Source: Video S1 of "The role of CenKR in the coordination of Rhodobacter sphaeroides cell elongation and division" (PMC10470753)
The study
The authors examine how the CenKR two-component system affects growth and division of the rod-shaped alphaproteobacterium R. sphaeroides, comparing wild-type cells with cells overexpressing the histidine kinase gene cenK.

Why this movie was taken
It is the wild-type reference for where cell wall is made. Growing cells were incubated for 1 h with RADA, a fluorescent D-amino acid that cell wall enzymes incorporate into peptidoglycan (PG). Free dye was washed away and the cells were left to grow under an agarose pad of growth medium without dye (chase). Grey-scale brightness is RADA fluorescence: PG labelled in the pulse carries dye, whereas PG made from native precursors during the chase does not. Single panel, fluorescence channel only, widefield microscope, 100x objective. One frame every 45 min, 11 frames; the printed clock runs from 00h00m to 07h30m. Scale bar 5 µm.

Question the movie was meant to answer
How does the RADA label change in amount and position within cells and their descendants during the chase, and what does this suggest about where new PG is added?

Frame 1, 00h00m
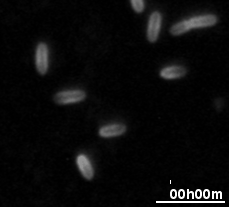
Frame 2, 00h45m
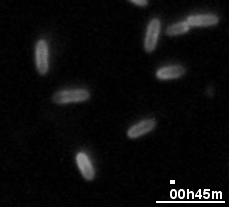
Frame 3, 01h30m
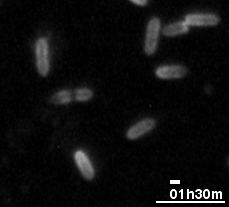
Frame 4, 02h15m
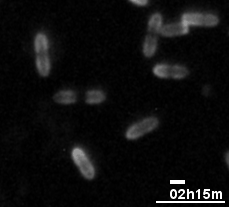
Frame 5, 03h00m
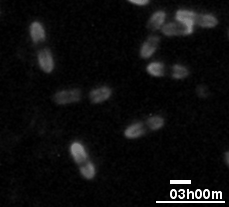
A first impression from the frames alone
Cells lengthen a lot before any dark zone opens, and the labelled wall itself seems to get longer. Seen: by rough eye measurement against the scale bar, the lower right rod grows from about 2.0 µm (00h00m) to about 2.8 µm (02h15m) with only a shallow dip in label. At 03h00m its two labelled halves add up to more than the original rod. The upper-left rod looks similar. Inference: a pure midcell zone adding about 0.8 µm of unlabelled PG should have left a resolvable dark band by 02h15m. Insertion may therefore be dispersed or broad early, mixing new strands into old wall, and become zonal only near division. The notes concluded that zonal insertion dominates and did not compare labelled length with starting length. Caveats: the rod turned between the first two frames, so tilt may have shortened it at the start, and blur adds apparent length at each labelled edge.

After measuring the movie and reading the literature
Labelled cell wall lengthens before dark gap opens
In 5 of 5 measured bacteria the dyed cell wall got longer during the first 90-135 minutes after the dye was washed away and only a shallow dip formed at the middle, but each cell also got brighter, so leftover dye entering new wall is a likelier cause than growth spread along the whole side wall.

What cannot be tested comes first: the film has no stable brightness standard and no second wild-type movie, so the cause stays open.

After an hour in a fluorescent D-amino acid the rods were washed and left to grow. If new wall were undyed and laid down in a narrow midcell ring, dyed wall should keep its length and part around a dark gap. In 5 of 5 isolated rods it did not. By 2h15 the upper-left rod had gone from 1.88 to 2.88 µm and its dyed length from 1.90 to 2.90; three others gained about 0.65 µm of each, and a fifth, further on in its cycle, 0.76 and 0.62 µm by 1h30. The midcell dip was only 0.43-0.68 of the peak. Opening each cell's own first frame by the measured growth predicts 0.03-0.22, or at most 0.40 with exaggerated blur. The same optics later show dark zones, although constriction helps. The rod the reader thought clearest has a clipped or posterised pole; the case rests on the others.

Fits without new dye give a wide growth zone that narrows to midcell. But total fluorescence rises 11-32% in 90 min, which a clean chase cannot do. In 4 of 5 rods the rise matches, within about 5%, what fully dyed new wall would give, and it differs between cells, unlike a display gain. Leftover dye entering medial wall is therefore my preferred reading, at about 55%. Against it: the fifth rod rose 13%, not 42%; the cenK movie shows no early rise; and at 45 min broad insertion fits equally well (0.051 v 0.049). Growth along the whole cylinder is disfavoured: by 2h15 it should dim flanks relative to poles to 0.81-0.92, and 4 of 5 rods stay at 0.98-1.03. A broad central zone remains possible.

The paper reads the movie as exclusively medial synthesis. Its montage shows a filled cell in the first rows, MreB sits at midcell in short cells and its model draws a diffuse medial zone, but delay and dyed length are not measured. Sidewall then midcell synthesis was reported in this species with HADA (PMC6381277), and dispersed-then-medial growth in Caulobacter. What is left is a caution: the first 90 minutes of this chase are weak evidence on where wall is added. A dye-free hold before imaging, fixed exposure with beads, and a short second-colour pulse in newborn cells would decide it.

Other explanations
(1) Broad or dispersed early insertion of undyed wall, narrowing later, about 30% (mostly the version confined to a central band of about 0.6-1 µm). For: with no new label, best stretched-zone width is 0.9-2 µm at 45 min (4 rods fitted), 0.6-1.2 at 1h30 in 4 of 5 (ML 0.3), 0.3-0.9 at 2h15 and 0.03-0.6 at 3h00; simulated 0.03, 0.6 and 1.2 µm zones were recovered. Interval 2h15-3h00 alone favours about 0.3-0.6 µm in 4 of 4. PMC6381277 reports sidewall synthesis in this species. Against: needs brightness gains of 1.09-1.31 at 1h30 that differ between cells. Whole-cylinder dilution predicts flank/cap brightness falling to 0.81-0.92 by 2h15; observed 1.03, 0.98, 0.99, 1.02 in UL, LR, C, ML and 0.86 in R, so it fails in 4 of 5. MreB sits at midcell even in the shortest cells (Fig. 6A,B). A mixture with the preferred account is possible.
(2) Strictly zonal unlabelled growth hidden by blur, about 5%. Against: a check, 5 of 5. Among unlabelled zones the narrowest is the worst fit at 0-45 min in 5 of 5, but at 0-1h30 in only 4 of 5 (ML is the exception), and at 45-90 min the widest is worse in R and ML.
(3) Focus, tilt, gain and clipping as the sole cause, about 10%. For: width jump from frame 1 to 2, LR plateau. Against: the effect is in rods that are not at the frame maximum, and lengthening continues over all early frames.

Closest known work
Nearest: PMC6381277 (opened): HADA in wild-type R. sphaeroides, PG assembly along sidewalls during elongation, at the division plane at early and late division, then back to sidewalls. Same species and same proposed order; static pulse labelling, not a chase. Left as new: only the measurement that in the source's own chase the labelled wall lengthens and total label rises before a gap opens.
PMC12130487 (opened): FDAA chase at 5-min frames; Caulobacter mainly midcell with some early dispersed growth; R. capsulatus unidirectional midcell; cites the source paper for bidirectional midcell growth in R. sphaeroides. PMC8429850 (opened): Caulobacter dispersed then FtsZ-dependent medial elongation. PMC10470753: source, opened. PMC11492190 and PMC5628581: search hits only, not opened.

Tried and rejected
Fixed-threshold areas: brightness-dependent, replaced. Debris spot as brightness standard: not trackable. Top-edge bright object: cut by the frame and plateaued. Common gain across cells: tie at 45 min; at 1h30 0.125-0.149 for all models, dominated by ML. Flank/cap and centre/cap brightness, meant to be gain-free: flank/cap nearly constant, but simulation showed the half-maximum edge makes it weak at 45-90 min, so only the 2h15 comparison is used. No single constant model reproduces every value: fully labelled insert keeps the centre too bright by 2h15 (predicted 0.97-1.07, seen 0.16-0.84), so the label must fade.

